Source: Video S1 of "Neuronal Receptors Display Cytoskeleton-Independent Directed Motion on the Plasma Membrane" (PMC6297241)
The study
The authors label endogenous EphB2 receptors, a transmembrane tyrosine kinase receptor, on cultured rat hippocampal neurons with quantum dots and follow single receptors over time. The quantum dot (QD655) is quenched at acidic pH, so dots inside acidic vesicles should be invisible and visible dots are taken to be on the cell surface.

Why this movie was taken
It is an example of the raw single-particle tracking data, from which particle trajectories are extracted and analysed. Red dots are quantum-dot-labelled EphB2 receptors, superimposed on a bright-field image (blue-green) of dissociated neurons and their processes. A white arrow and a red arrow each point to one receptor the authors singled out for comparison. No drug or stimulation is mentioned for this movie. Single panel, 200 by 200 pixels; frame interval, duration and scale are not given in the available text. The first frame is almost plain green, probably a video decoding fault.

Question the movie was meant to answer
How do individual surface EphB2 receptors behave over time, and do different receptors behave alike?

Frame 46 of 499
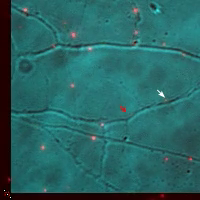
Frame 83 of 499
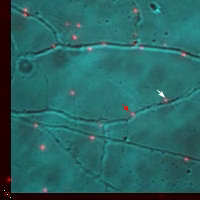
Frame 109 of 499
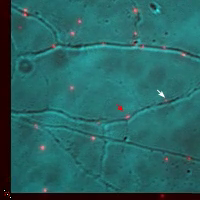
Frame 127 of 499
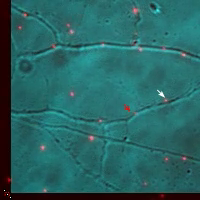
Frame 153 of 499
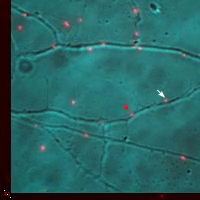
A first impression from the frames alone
One receptor makes a long, mostly one-way journey along a straight line away from its group. Seen: a dot near the brightest receptor of the group (frames 43-83) lies farther out at 100-114, 143, 171, 214, 314-342 and 356-385, and is close to the field edge by 439-456. All positions fall on nearly one straight line. It makes only short reversals (for example 157, 185, 399-413). The notes lost the third dot around frame 91 and never followed this arm, yet the net displacement rivals that of the solitary receptor. Inference: an unresolved thin process carries it. The persistence could be chance diffusion, retrograde or outward membrane flow in a filopodium-like process, or outgrowth of that process, which would be unseen because the bright-field view is a still image. Gaps, such as near 127, 200 and 228-299, leave identity assumed.

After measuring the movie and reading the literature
One receptor wanders out along a faint process
A labelled receptor really does end up far along a straight, barely visible line, but it turns back several times and its net journey is no longer than random diffusion along a line would give in about one run in ten.

The first reader saw a receptor leave its group and travel mostly one way along a straight line to the top edge, on an unseen process. The claim concerns one dot in the paper's only movie. It could not be tested in raw data, with a membrane dye, or with drugs, so its cause is untested.

The line is real. The whole-movie projection shows two arms meeting in a Y, the outer one straight to about half a pixel. The dot sits at the fork until about frame 62 and ends 30 px away. Two dots are seen on this arm in only 3 frames. It is almost unseen at 219-271, so a single receptor is likely but not proven.

'One-way' does not hold up. The still frames hid big returns, such as about 10 px around frames 382-410 and 6 px around 458-465. Mean squared displacement grows almost linearly, as in diffusion. Its own short-step diffusion predicts a 19 px spread; it went 30 px, which random walkers with the same gaps do 9-12% of the time. Another of the 5 mobile dots compared has the same ratio.

Evidence against my reading: outward block steps outnumber inward ones 29 to 12, with chance of 1.5-3% for blocks of 5-15 frames and 13% at 20, and none of the other 5 dots shows this. It was found after the fact, and picking one of six dots weakens it. The net-displacement test would also miss a drift of the estimated size two times in three, though it would catch one 2.4 times larger 96% of the time. My version of the paper's sliding-window test did not flag the track, but it flags pure diffusion 31% of the time, so I do not lean on it.

The path is not wholly unseen: a faint dark line lies where the dot moves, out to the edge, before the dot gets there. A line already full length in the still image speaks against outgrowth. That it is a neurite or filopodium is inference.

The paper plots other elongated tracks but does not discuss this dot or this Y. Diffusion of labelled membrane proteins along thin hippocampal neurites is already published (PMC3183067).

Verdict: a real, long excursion on a faint thin line, best read as ordinary one-dimensional diffusion (about 75%). A slow outward drift (about 15%) cannot be excluded from one compressed track.

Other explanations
1. Slow outward drift or membrane flow plus diffusion (about 15%). Estimate 0.063 +/- 0.039 px/frame. Power 34% at that size, 96% at 0.15 px/frame: steady fast drift is excluded, slow drift is not. For: 29 v 12 block steps, in 1 of 6 dots. Against: net displacement is within diffusion; reversals of 6-10 px.
2. Short directed bursts as in the paper (about 5%), e.g. frames 62-125 (+13.5 px). The sliding test would catch 1 px/frame for 20 frames in 98% of runs and 0.5 px/frame for 40 frames in 91%, but a 0.21 px/frame phase of 63 frames in only 54%, against a 31% false rate. Large bursts are therefore unlikely; a weak phase is not excluded. Four of the 5 other mobile dots do cross 1.561, which at this false rate proves nothing.
3. Different dots make up the early and late positions (about 4%). Frames 219-271 leave it open; 3 frames with two detections speak weakly for it. It would shorten the journey, not lengthen it.
4. Outgrowth or retrograde actin flow (about 1%): the line already spans the arm to the field edge in the still bright-field, and the dot returns inward repeatedly. Which end is the tip is unknown.
5. Stage drift or video artefact (below 1%): fixed dots stay compact in the projection. The still bright-field cannot test drift.

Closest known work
Nearest: PMC3183067 (opened, parts): quantum dots on GFP-GPI diffuse along 75-550 nm neurites of cultured hippocampal neurons, analysed by axial displacement. Same geometry and kind of motion; differs in the molecule, and I saw no branch in the parts read. What is left as new is only an unproven outward step excess in one dot.
PMC6297241 (source, opened): same receptor and movie; tracks along processes, mostly diffusive with brief directed bursts; this track is not discussed.
PMC2518865 (opened, passages): virus particles on filopodia show near one-dimensional diffusion, or steady actin-driven motion towards the cell body. Differs in cargo, and its directed form is retrograde.
PMC2825272, PMC2810327, PMC2901346 (search abstracts only, not opened): a model of GABA receptors coupled to growth-cone microtubules; surface diffusion of other proteins on hippocampal neurons.

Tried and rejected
The first detector run failed at the image edge and was redone. Tracks of fixed dots came out too short because median subtraction removes them. Tracks of the 5 other mobile dots were automatic, region-limited and only roughly checked; context, not a strict null. The red-channel ridge test before the dot's arrival was weak over the inner and middle arm (6-10% of control lines as deep); over frames 20-110 the ridge was lost in red on those segments, where the dot's own light fills it, and one green segment was at 11%. Early-late image shift of zero says nothing on drift because the bright-field is still. Video smoothing makes short lags look persistent, so simulations were repeated with 3- and 5-frame smoothing. The alpha test was dropped as support after its 31% false rate.

